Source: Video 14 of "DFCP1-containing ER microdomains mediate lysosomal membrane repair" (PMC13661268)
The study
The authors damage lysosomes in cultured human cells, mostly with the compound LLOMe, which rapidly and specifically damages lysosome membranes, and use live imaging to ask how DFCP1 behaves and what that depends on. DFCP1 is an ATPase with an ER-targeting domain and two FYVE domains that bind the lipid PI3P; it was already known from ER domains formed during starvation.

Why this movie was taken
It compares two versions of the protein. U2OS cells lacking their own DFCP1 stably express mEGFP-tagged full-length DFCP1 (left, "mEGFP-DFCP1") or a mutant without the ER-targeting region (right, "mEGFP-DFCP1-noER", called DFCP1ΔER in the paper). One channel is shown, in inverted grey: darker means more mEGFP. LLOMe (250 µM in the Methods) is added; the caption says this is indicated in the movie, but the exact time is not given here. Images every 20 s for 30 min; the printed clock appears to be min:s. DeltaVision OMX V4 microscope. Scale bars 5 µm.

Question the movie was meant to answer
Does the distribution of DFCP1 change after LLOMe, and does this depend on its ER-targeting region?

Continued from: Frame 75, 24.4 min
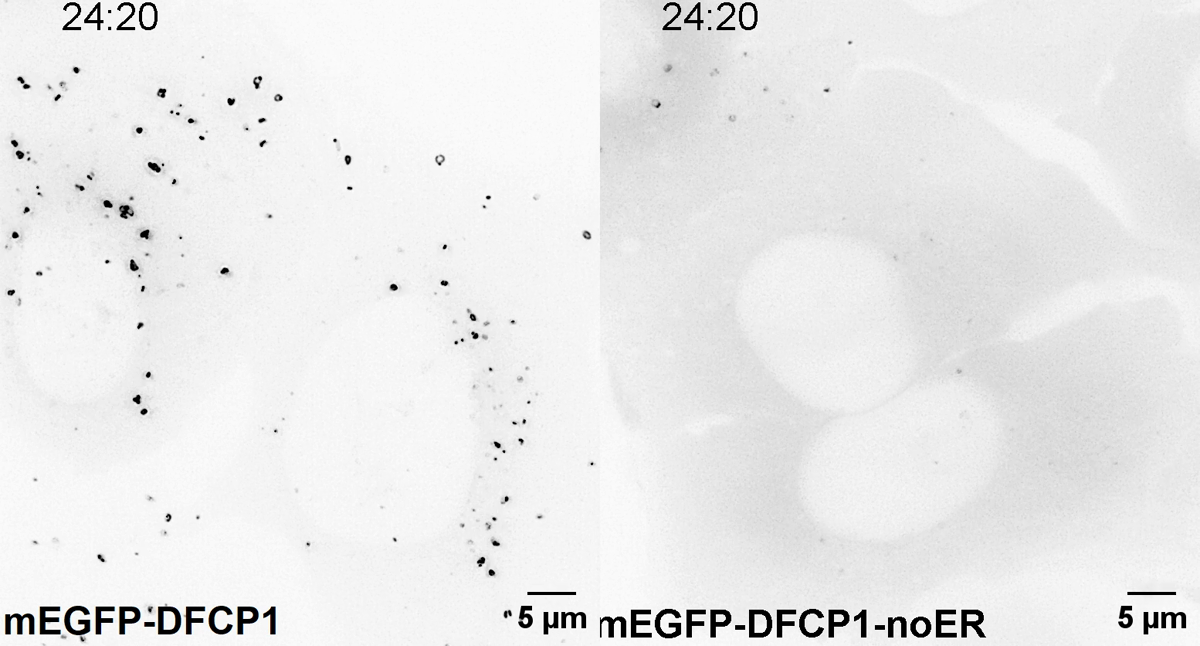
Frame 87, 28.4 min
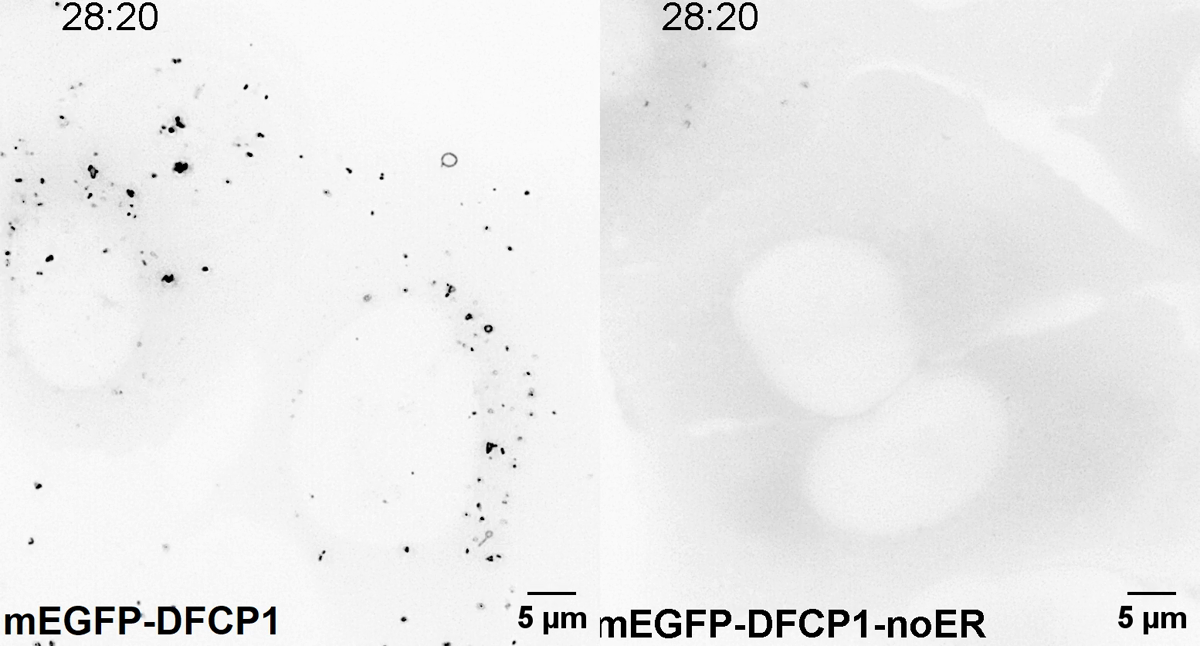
Full-length DFCP1 declines again in the left cell, about 20 to 24 minutes after LLOMe, while the right cell holds at about 45 intense foci. The left cell goes from about 64 to 49, so shutdown is not synchronous. Foci along its lower nuclear edge pale from 27:00 and are nearly gone by 28:20, probably through DFCP1 release, though loss of focus could contribute. Higher up, neighbouring foci converge from 26:20 into two compact bodies. Another site stretches into a DFCP1-positive tubule at 25:00–25:40, then gives way to separate foci that regroup farther from the nucleus. This outward shift weakens my suggestion of general inward movement.

Above the right nucleus, a nearly stationary ring widens from about 0.9 µm at 25:00 to about 1.4 µm at 28:20. Unlike the earlier ring, it gains DFCP1 while it grows: its total signal more than doubles between 25:00 and 27:20, and it pales only slightly afterwards. DFCP1 is therefore probably still being recruited here as the membrane, a swollen lysosome or omegasome-like ER, expands; simple dilution cannot explain it, although a focus change may add to the rise.

DFCP1ΔER stays diffuse; only a few faint specks remain in the neighbouring cell, so extra time does not compensate for missing ER targeting.

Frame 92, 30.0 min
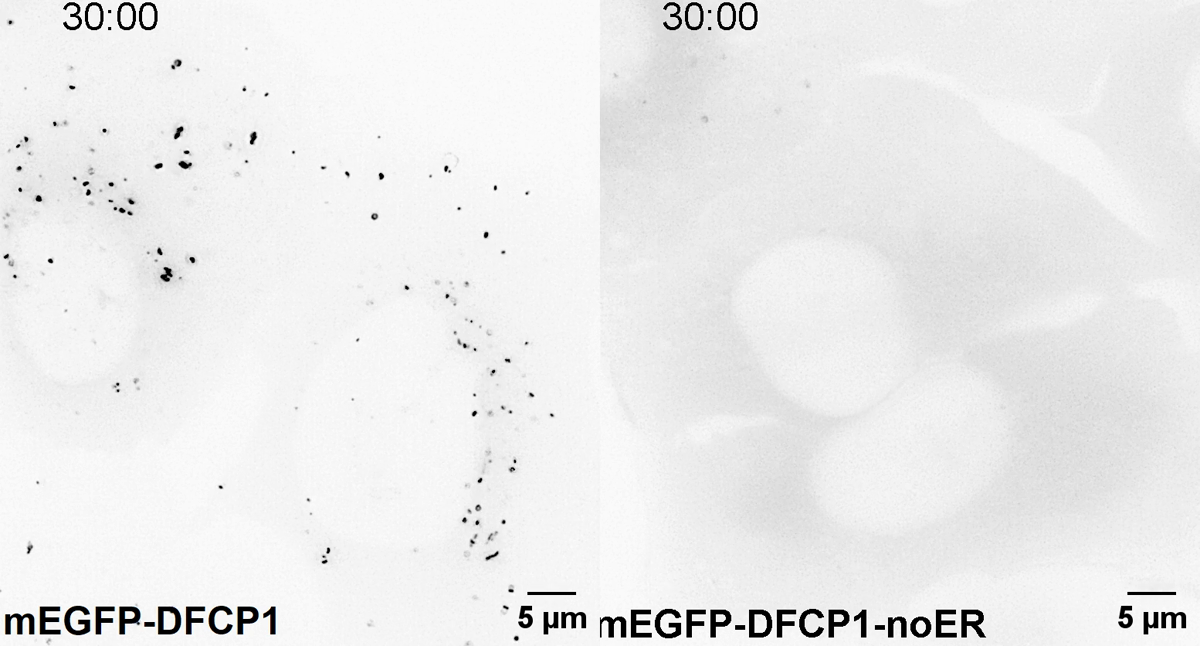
Full-length DFCP1 is still remodelling about 26 minutes after LLOMe, and clustering proves reversible again. In the left cell, one of the bodies that had just compacted separates into smaller foci and the other shrinks, while two foci nearby join by about 29:20. A dense cluster beside the right nucleus also breaks up. Weak foci return below the left nucleus, so focus contributed to their loss and I overstated release there. Overall numbers now hold at about 50 in each cell, still well above the levels before LLOMe.

The ring above the right nucleus, which had loaded DFCP1 as it grew, now loses it. It stays about 1.5 µm wide but its rim pales steadily until it is barely visible, while a small dense focus appears at its edge from 28:40 and intensifies. DFCP1 is therefore probably leaving this membrane, perhaps as PI3P falls; it may be collecting into the focus, or the focus may be a separate organelle that has docked. Starvation omegasomes end instead by constricting (PMC10329651), and this ring does not shrink as it fades, which argues against an ordinary omegasome ending.

DFCP1ΔER stays diffuse to the end, with only faint specks in the neighbouring cell. Within this movie, LLOMe redistributes DFCP1, and robust, sustained assembly depends on its ER-targeting region.

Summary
DFCP1 can attach to membranes through its ER-targeting region and its PI3P-binding FYVE domains. Before LLOMe, full-length DFCP1 occupied a weak cytoplasmic haze, faint perinuclear curls and scattered mobile dots; DFCP1ΔER was diffuse. LLOMe was marked between 3:40 and 4:00, with no immediate redistribution, as expected if lysosomes must first take up and process the drug. Full-length foci then rose from about 25 to 87 in the left cell and from about 10 to 62 in the right by 13:20, with the left cell leading from about 7:00. Some resolved as rings, so DFCP1 probably coats organelles or lies in ER wrapped around them. Foci peaked around 15–16 min. The left cell declined from about 16 min, the right cell only after about 20 min, and clusters formed and dispersed throughout. About 50 foci per cell remained at 30:00. DFCP1ΔER formed only sparse, faint specks and small rings, most numerous around 18–19 min, and was almost entirely diffuse at the end.

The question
Yes: full-length DFCP1 redistributes after LLOMe, and robust redistribution depends on the ER-targeting region. Comparing 4:00 with 13:20 shows this best: foci multiply around both full-length nuclei, while DFCP1ΔER stays diffuse. The 20:20 and 30:00 frames show that more time does not close the gap, although faint mutant specks at 16–20 min argue against an absolute requirement.

The movie answers clearly for these cells, but only partly for mechanism. Lysosomes, ER and PI3P are unmarked, no vehicle control is shown, and each version is seen in few cells. Other movies of the study help: DFCP1 partly encircles a LAMP1-marked body, it lines a hole in the SEC61β-marked ER, and with the VPS34 inhibitor SAR405 it forms almost no foci after LLOMe. Together these suggest that both PI3P and the ER anchor are needed. Pre-existing dots mean only the increase counts as the response, and the mutant already differed at rest. Expression or damage may also differ between lines.

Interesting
1. Two DFCP1 rings grow to about 1.5–1.9 µm but load differently. One keeps its total signal while widening to 1.5 µm, then pales and is lost; the other more than doubles its signal as it grows, then fades at constant width while a dense focus appears at its edge. DFCP1 may be recruited to an expanding membrane and later leave as PI3P falls. Moderate confidence in the sequence, low in its cause, from two rings in one focal plane. Test: z-stacks with LAMP1, PI3P and ER markers, adding a VPS34 inhibitor once rings have formed.

2. DFCP1ΔER makes weak, late specks and rings, varying between cells. The FYVE domains may bind damage-induced or endosomal PI3P without an ER anchor. Low to moderate confidence: a companion ΔER panel with no LLOMe marker shows no such rise, but it is probably thapsigargin-treated and is not a plain vehicle control. Test: vehicle controls, a FYVE-dead ΔER mutant, and matching for expression and galectin-3-marked damage.

3. The two full-length cells rise and fall out of step: the left cell gains foci first and loses them first. Turnover may therefore follow a fixed time after each cell's own recruitment. Low confidence, with two cells and some focus drift. The falling haze does not reveal the source of the recruited DFCP1, because it fades by a similar fraction in the mutant and in companion panels without foci, as bleaching would produce. Test: track many cells with a damage marker, and photoactivate ER or cytosolic DFCP1 before LLOMe.

